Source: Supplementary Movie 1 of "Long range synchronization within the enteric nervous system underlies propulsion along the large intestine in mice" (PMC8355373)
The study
The authors film isolated whole mouse colon (C57BL/6J, about 6–7 cm long, in oxygenated Krebs solution at 35 °C) while recording smooth muscle electrical activity with suction electrodes on its outer surface, to infer how the enteric nervous system acts during movement of content.

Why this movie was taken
It is the basic recording with closely spaced electrodes, 1 mm apart along the mid colon. The colon is distended by infusing Krebs solution from the proximal (oral) end; no drug is mentioned. Top left: video of the colon, oral end left, anal end right, with labels for Electrode 1 (orange) and Electrode 2 (blue). Below: the two electrical traces in matching colours. Right: spatio-temporal map of gut diameter, oral left, anal right, time along the vertical axis; white is small diameter (contracted), black is large (dilated). The green line on video and map is an author overlay tracking contraction position. The dark vertical band in the map is not explained. Scale bars 10 s; no clock or length scale printed.

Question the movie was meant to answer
How do wall movements during fluid filling relate in time to electrical activity in the mid colon, and how do the two nearby recordings compare?

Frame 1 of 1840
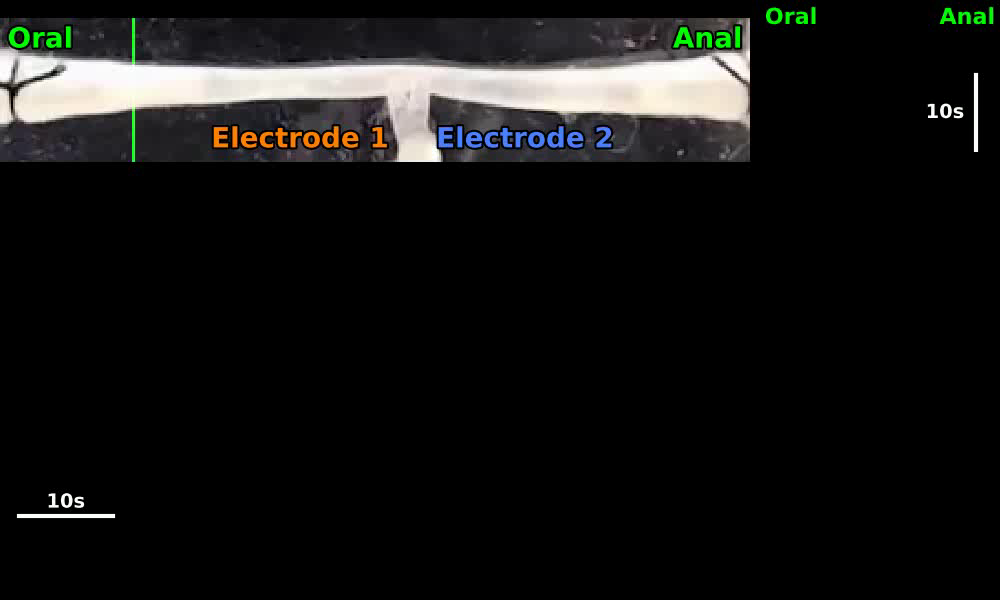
The isolated mouse colon is a muscular tube that carries its own control circuit. Circular and longitudinal smooth muscle form the outer wall, and between them lies the myenteric plexus, whose sensory neurons, interneurons and motor neurons can organise propulsion without the brain or spinal cord. Interstitial cells of Cajal and gap junctions help spread excitation through the muscle. In other work on this organ, stretch activates enteric circuits that excite muscle, largely through acetylcholine and tachykinins, and inhibit it, through nitric oxide and purines. Muscle action potentials then admit calcium and drive contraction. Here, Krebs infused from the oral end supplies the stretch, and two suction electrodes 1 mm apart on the mid colon test whether neighbouring muscle fires together as the wall moves.

At this moment the colon looks quiet: its outline is smooth, with no ring-like constriction, and it tapers gently from wider tied ends to a narrower middle where the electrode assembly meets it. That narrowing could reflect resting tone, uneven filling or the attachment itself; one frame cannot separate these. The overlay line sits in the proximal colon, but no contraction is evident there. Both traces and the diameter map are still blank, so muscle firing cannot yet be judged.

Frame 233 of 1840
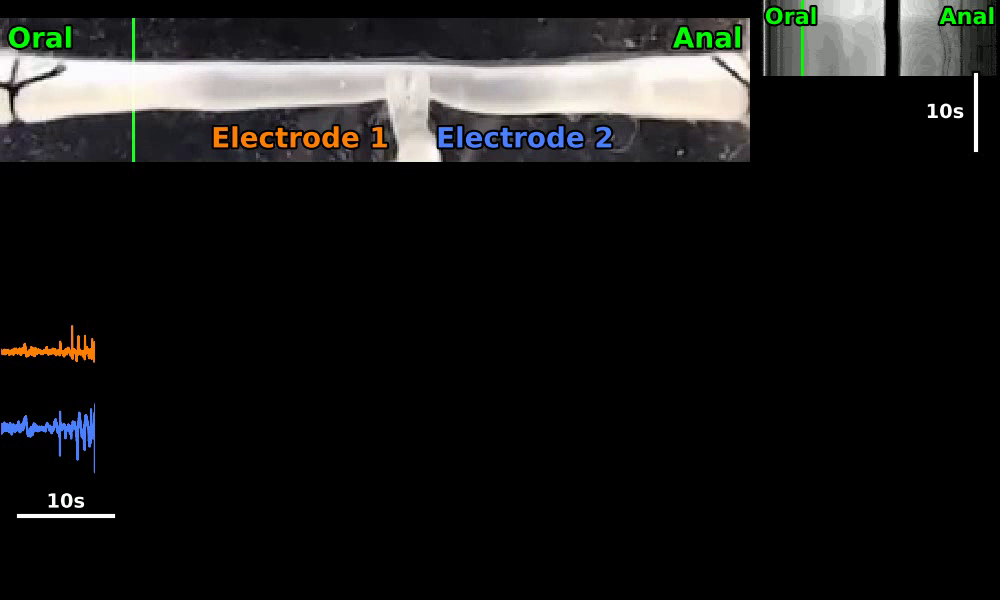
Krebs has stretched the colon, and mid-colon muscle has answered by switching from near silence to repetitive firing. The gut widens rapidly on both sides of the electrodes from about 2 to 4 s, turning more translucent, and then creeps wider; the diameter map darkens to match. The incoming fluid is therefore stretching and thinning a compliant wall. Both electrodes share a small deflection near 2.5 s, just as the wall widens, so that one may be mechanical. Clear spiking starts only about 6 s in, when most of the widening is over. The discharges grow and recur at roughly 1.5 per second, broadly together at the two sites, although their shapes and sizes differ.

Such shared timing suggests a common drive. In other work on mouse colon, most myenteric neurons fire at about 2 Hz during motor complexes and drive muscle at that rate (PMC7418536), and tetrodotoxin abolishes the spike bursts (PMC8934436); stretch is probably recruiting that circuit here. Electrical spread through coupled muscle could also align sites only 1 mm apart. No ring-like constriction has formed and the tracking line stays in the proximal colon, so firing here precedes any obvious local contraction.

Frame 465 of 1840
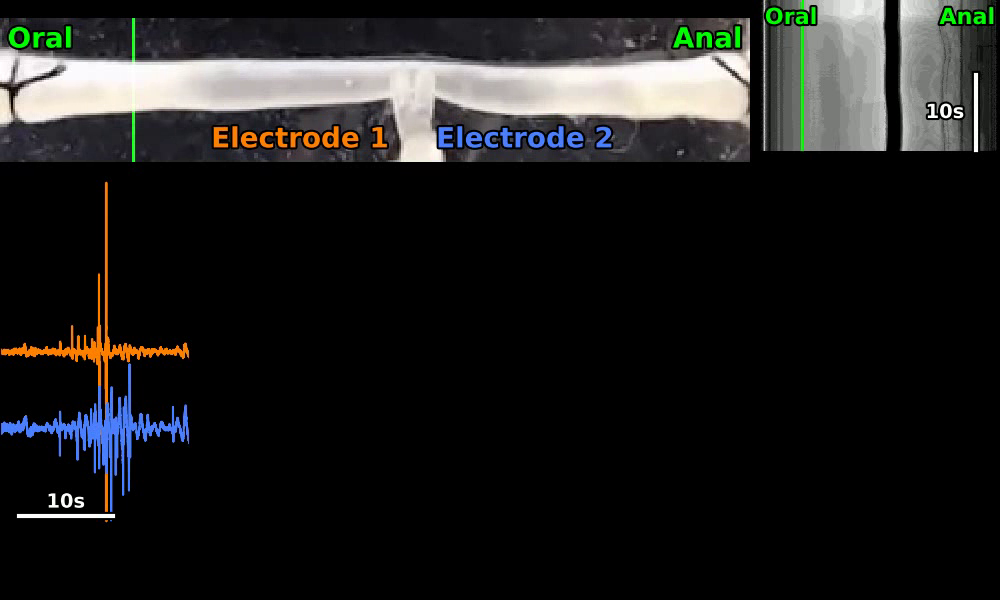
The mid-colon muscle completed one burst and then largely quieted, without producing a propulsive contraction. Firing climbed to a peak at about 10–11 s, when electrode 1 recorded one exceptionally large discharge that exceeds the plotted range. Electrode 1 then dropped to small ripples, while electrode 2 kept discharging strongly at roughly 1.5 per second until about 13 s. After several quieter seconds, small deflections are returning at both sites near 17–19 s.

The sites share the burst's overall timing but not its strength, which refines the earlier picture of a common drive. Enteric motor neurons may be pacing the region while local muscle responds unequally; electrode seal or movement could also explain the difference, especially the single outsized spike.

Filling has nearly plateaued and no ring forms. As the burst ends, from about 12 to 16 s, the electrode attachment shifts anally by almost 1 mm and the wall beyond it narrows by about 5%, while the oral wall widens slightly; both are recovering by the end. That may be a weak muscle response to the burst, circular or longitudinal, though tissue sliding could mimic part of it. The drive was probably too weak or too local to close the lumen, or was opposed by inhibitory neurons.

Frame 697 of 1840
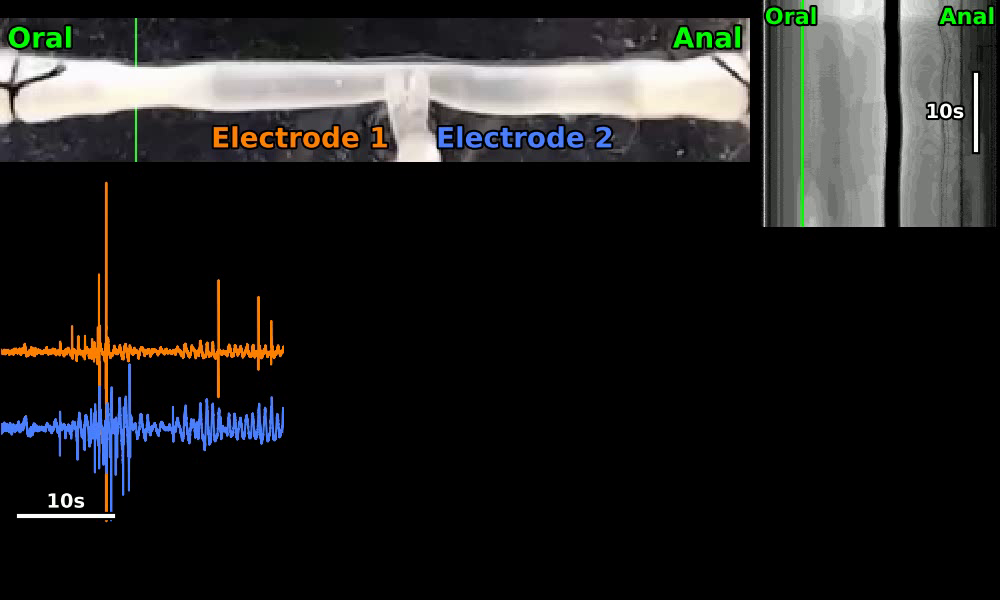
The proximal colon is now starting a contraction while muscle farther anally is already firing rhythmically. The wall narrows and turns more opaque at the tracked site, and the map brightens there from about 25 s; the bore there has lost some 10–15% by now. The adjoining segment toward the electrodes stays wide and translucent. Circular muscle is probably shortening, with fluid filling the relaxed segment ahead. The narrowing is shallow and has barely advanced, so this is initiation rather than established propulsion.

Electrode 2 resumed firing near 18 s, before this narrowing was evident, and settled into regular discharges of about 1.6 per second. Electrode 1 shows smaller ripples that match them almost one for one, plus isolated large spikes near 22, 26 and 27.5 s. The ripples are probably excitatory junction potentials, the muscle's response to motor neuron release, with only an occasional one setting off an action potential. Mid-colon drive therefore does not require the contraction to have arrived. An enteric circuit spanning both regions could pace this activity, although local distension remains possible. The electrode attachment finishes drifting back orally, mostly before the proximal wall narrows, so that contraction is unlikely to be pulling it; longitudinal muscle relaxing is one possibility.

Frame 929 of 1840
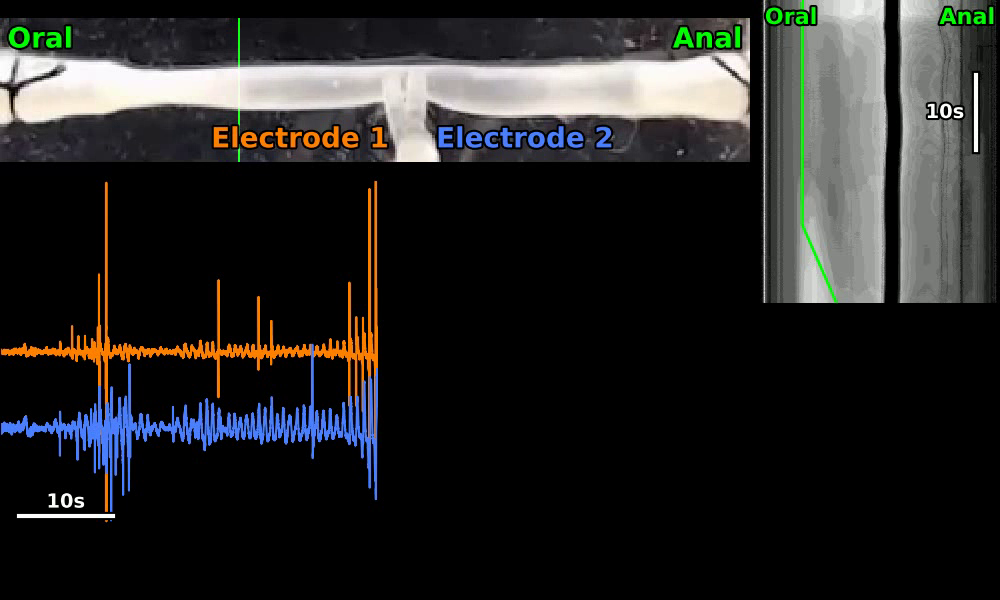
The proximal contraction has become propagating: its leading edge travels anally at a fairly steady pace, roughly 1 mm/s if the organ is about 6.5 cm long, but remains well short of the electrodes. Wall behind that edge stays narrow and opaque, and the map's bright zone widens, so circular muscle is recruited ahead faster than it relaxes behind. The squeeze is still partial, taking about a fifth to a quarter off the proximal diameter. The segment toward the electrodes remains wide and translucent, consistent with a relaxed or fluid-filled receiving segment.

Mid-colon muscle intensifies before the contraction arrives. Electrode 2 keeps its rhythm, with one isolated large spike near 32 s, while electrode 1 shows only ripples until about 35 s. Sharp, large spikes then appear at both sites, riding on slower waves that keep recurring at roughly 1.5 per second. This looks like junction potentials that were already arriving in step and now grow enough to trigger action potentials. Excitatory drive may be strengthening, inhibition may be waning, or pressure from displaced fluid may add stretch. Strong firing here still produces no obvious local narrowing, so electrical activity leads the visible contraction.

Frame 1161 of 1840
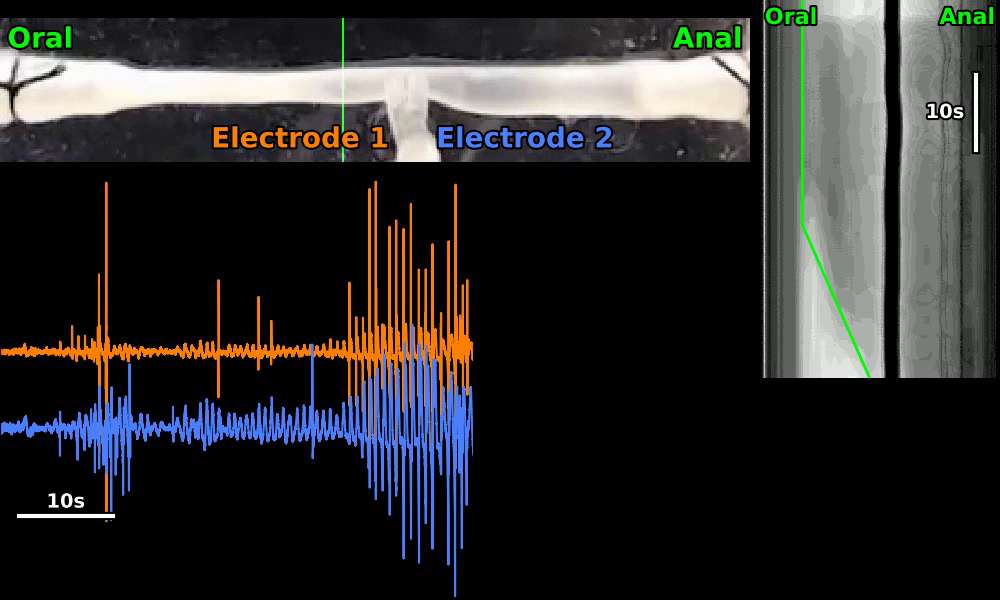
Circular muscle contraction is closing in on the recording sites, and mid-colon muscle has just fired its strongest sustained burst. The leading edge advances anally at a steady pace, still roughly 1 mm/s, to within about 5 mm of the electrodes. Nearly all the wall behind it stays narrow and opaque, so muscle recruited earlier holds its tone, which should hinder backflow. Narrowing also reaches slightly ahead of the tracked line: wall immediately oral to the electrodes starts to close at about 45–46 s. Wall anal to the electrodes remains wide and translucent.

Large discharges recur at about 1.4 per second and, for most of the burst, align at the two electrodes within a few hundredths of a second, with unequal heights. A signal moving with the contraction would need about 1 s to cover 1 mm, so the discharges are not carried along by the wave. The earlier mismatch looks less like separate pacing and more like uneven muscle recruitment or recording sensitivity under one shared drive. The burst began some 10 s before wall beside the electrodes narrowed, as expected if rhythmic enteric output runs well ahead of the contraction.

In the last 2 s or so, both traces turn faster and more irregular as that local narrowing begins. Stronger local excitation could cause this, but wall movement against the electrodes is equally plausible.

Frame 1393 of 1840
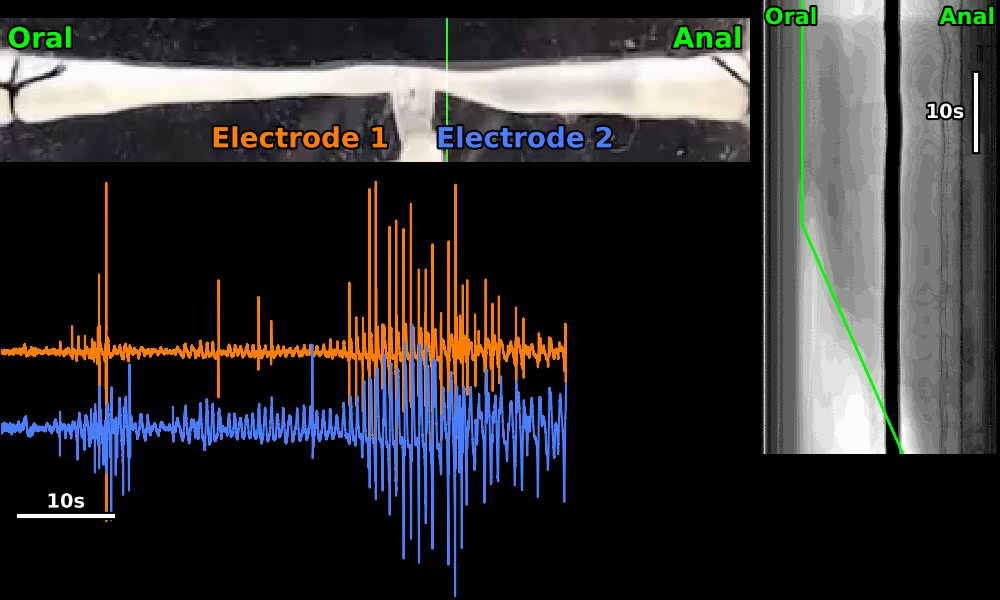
The contraction has crossed the recording sites and is entering the distal half of the colon. The wall just anal to the electrodes begins to narrow at roughly 50 s, several seconds before the tracked line gets there, and is now tapered and opaque, while more distal wall stays wider. The wall oral to them has reached its tightest state yet. The map's dark band coincides with the electrode attachment, so narrowing directly beneath it must be inferred from both sides.

Mid-colon firing weakens as the contraction arrives. Discharges shrink from about 48 s and slow gradually, from about 1.4 to about 1.2 per second, and most still coincide at both electrodes. The sharpest spikes become sparse while smaller waves persist between them, as if junction potentials continue but trigger action potentials less often. The faster firing noted earlier was therefore brief.

Electrical activity thus leads the local squeeze, but the two overlap: the largest discharges end just as the oral side starts to close, and the wall narrows fastest while firing declines. Distending fluid may have held activated muscle open until it was displaced, or inhibition may have waned late. The decline could reflect reduced stretch-driven excitation, although tightening wall could also alter the electrode seal.

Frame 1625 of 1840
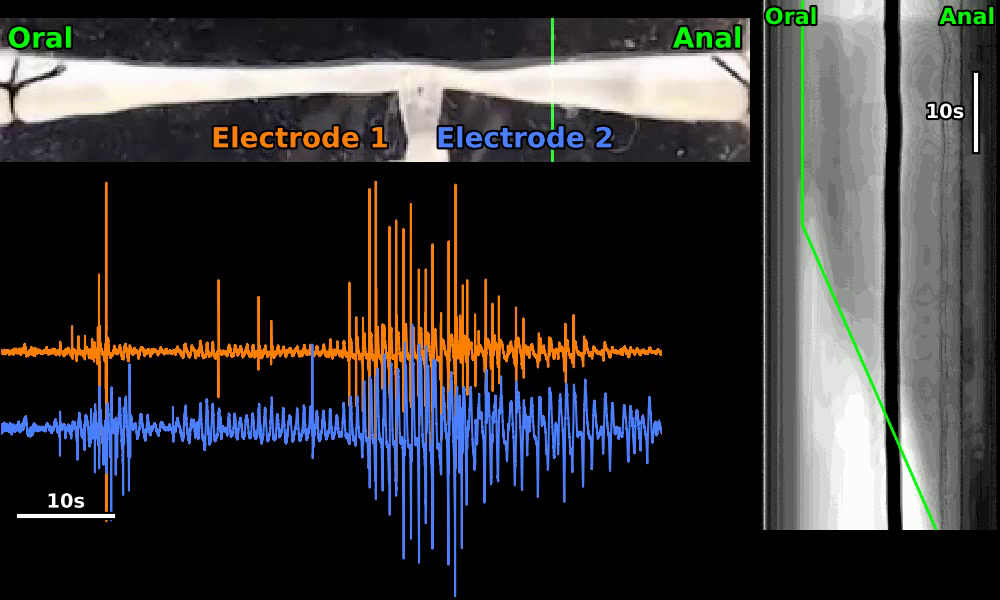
The contraction deepens in the mid colon and pushes into the distal colon, but more slowly than before. Wall just anal to the electrodes has lost about half its diameter, while the narrowing edge beyond it creeps on at some 0.6–0.7 mm/s, slower than the straight tracking line suggests. The wall farther ahead stays wide. Slower advance may reflect the pooled fluid's resistance or weaker distal drive. Oral to the electrodes the bore stays tight, which should discourage backflow, but the most proximal wall, where the wave began, has already reopened slightly.

Electrical drive at the recording sites is fading even though the adjacent wall remains tight. Electrode 1 falls to small ripples by about 62 s. Electrode 2 slows to roughly 1 discharge per second until then, and from about 63.5 to 66 s gives smaller ones at about 1.5 per second before nearly stopping. Pacing may therefore persist while the muscle's response shrinks. Muscle here may hold its length with little further firing because the emptied lumen offers little load; slow relaxation or calcium sensitisation could contribute.

At this speed, a 1 mm separation accounts for only about 1–2 s of delay, so electrode 2's longer discharge is probably not travel time. It also outlasted electrode 1 in the first burst, favouring a persistent difference in local muscle recruitment or electrode seal.

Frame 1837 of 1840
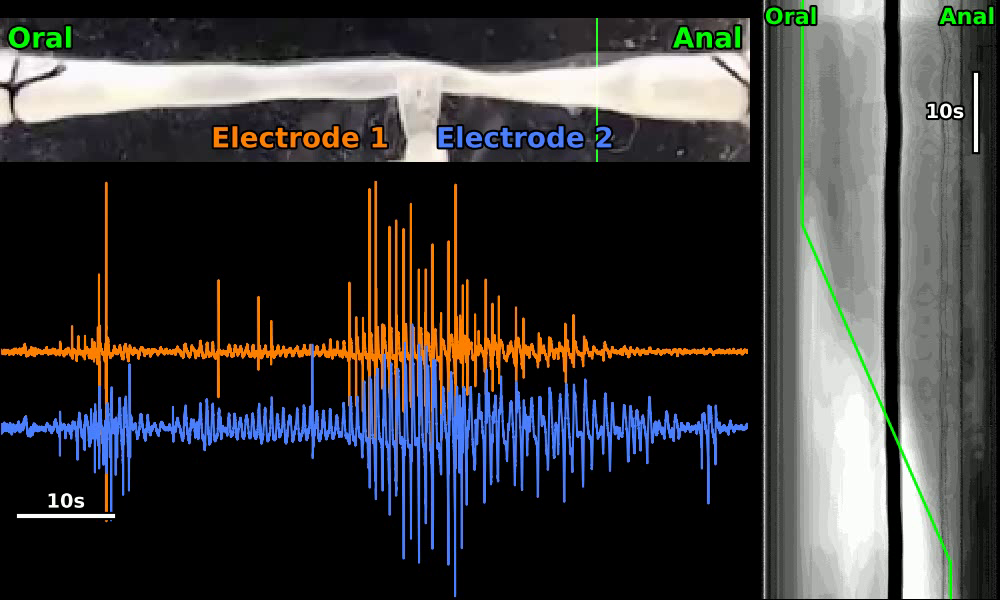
The contraction reaches its distal limit and the colon relaxes behind it. The tracked front halts near 71–72 s, about four-fifths of the way along the colon, but the wall between the electrodes and that point goes on narrowing slowly to the end, so the halt does not mark the end of muscle shortening. The terminal colon beyond stays wide, and this wave did not visibly close it. Excitatory drive may have faded, or fluid held by the tied end may have resisted the front.

From about 68 s, wall oral to the electrodes widens and turns more translucent, regaining roughly a quarter to a third of its contracted diameter, while the segment anal to them stays narrow, loosening only slightly right beside the attachment. The most proximal wall had already begun to reopen. Circular muscle thus seems to let go in roughly the order it was recruited, probably allowing new infusate, or some returning fluid, to refill the gut.

Electrode 2 falls nearly silent, then fires about three large discharges near 72–73 s at roughly 1.5 per second, while electrode 1 stays flat. The returning rhythm may be a brief episode of enteric pacing, perhaps from renewed stretch, but its absence 1 mm away leaves a local muscle response or movement possible.

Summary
The isolated colon combines a stretch-sensitive enteric circuit with excitable smooth muscle. In other work, distension recruits excitatory and inhibitory motor neurons, and muscle action potentials admit the calcium that drives contraction. Here, Krebs widened the colon mostly between 2 and 6 s. Mid-colon muscle fired a burst from about 6 to 13 s, but no propagating contraction followed.

Rhythmic firing resumed near 18 s, and proximal circular muscle began narrowing at about 25 s. From about 28 s the contraction travelled anally at roughly 1 mm/s, deepening as it went, while the wall ahead stayed wide. Mid-colon firing grew sharply from about 35 s, with the front still some 15–18 mm away, and stayed strong until about 47 s. Wall beside the electrodes began to narrow at about 45–46 s on the oral side and 50 s on the anal side, and the tracked front crossed at about 52–57 s as discharges weakened. Beyond the electrodes the narrowing slowed to about 0.7 mm/s. The tracked front stopped near 71–72 s, short of the anal end. The most proximal wall was reopening from the mid-50s, and wall oral to the electrodes from about 68 s.

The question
The movie answers this partly. In the one propagating contraction, strong mid-colon firing began about 10 s before local narrowing, overlapped its onset on the oral side, and declined while the wall closed (frames 929, 1161, 1393 and 1625). Electrical activity therefore runs well ahead of visible movement, and firing alone does not predict closure (frame 465).

The two sites share rhythm closely. Small waves, probably junction potentials, match almost one for one, and the large discharges they later carry align within a few hundredths of a second at about 1.4 per second (frames 697–1161), although amplitudes and durations differ. A signal travelling with the contraction would lag by about 1 s. This fits a common, probably enteric, drive. At 1 mm apart, muscle coupling or shared movement could also align them, but in a companion recording similar waves align to within about 0.1 s at sites 30 mm apart, which muscle coupling explains less easily. Without drugs or neuronal recording, the source stays inferred, and the electrode attachment hides the wall directly beneath.

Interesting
1. The first burst (6–13 s) produced no propagating contraction, only a slight, transient narrowing beyond the electrodes. Enteric circuits may have been active below the threshold for propulsion, or inhibition may have opposed them. I am confident of the burst, less of the narrowing, and unsure of the cause. Graded distension with intraluminal pressure recording, before and after blocking nitric oxide synthesis and P2Y1 receptors, would test this.

2. Discharge rhythm eased only from about 1.6 to 1.4 per second while amplitude rose, then slowed to about 1.2 and 1 per second once the wall closed, before small discharges at about 1.5 per second returned near 64 s. Some pacing cycles may fail to fire muscle as stretch falls, or the pacing itself may slow. I am fairly sure of the slowing, less of its meaning. Simultaneous myenteric calcium imaging could separate these.

3. Wall next to the electrodes stayed narrow as firing faded (about 62 s at electrode 1, 67 s at electrode 2), until the oral side began reopening at about 68 s. An emptied lumen, slow relaxation or calcium sensitisation could hold it shut. I am fairly sure of the mismatch, though electrode seal could contribute. Brief refilling, Rho-kinase inhibition and muscle calcium imaging would help.

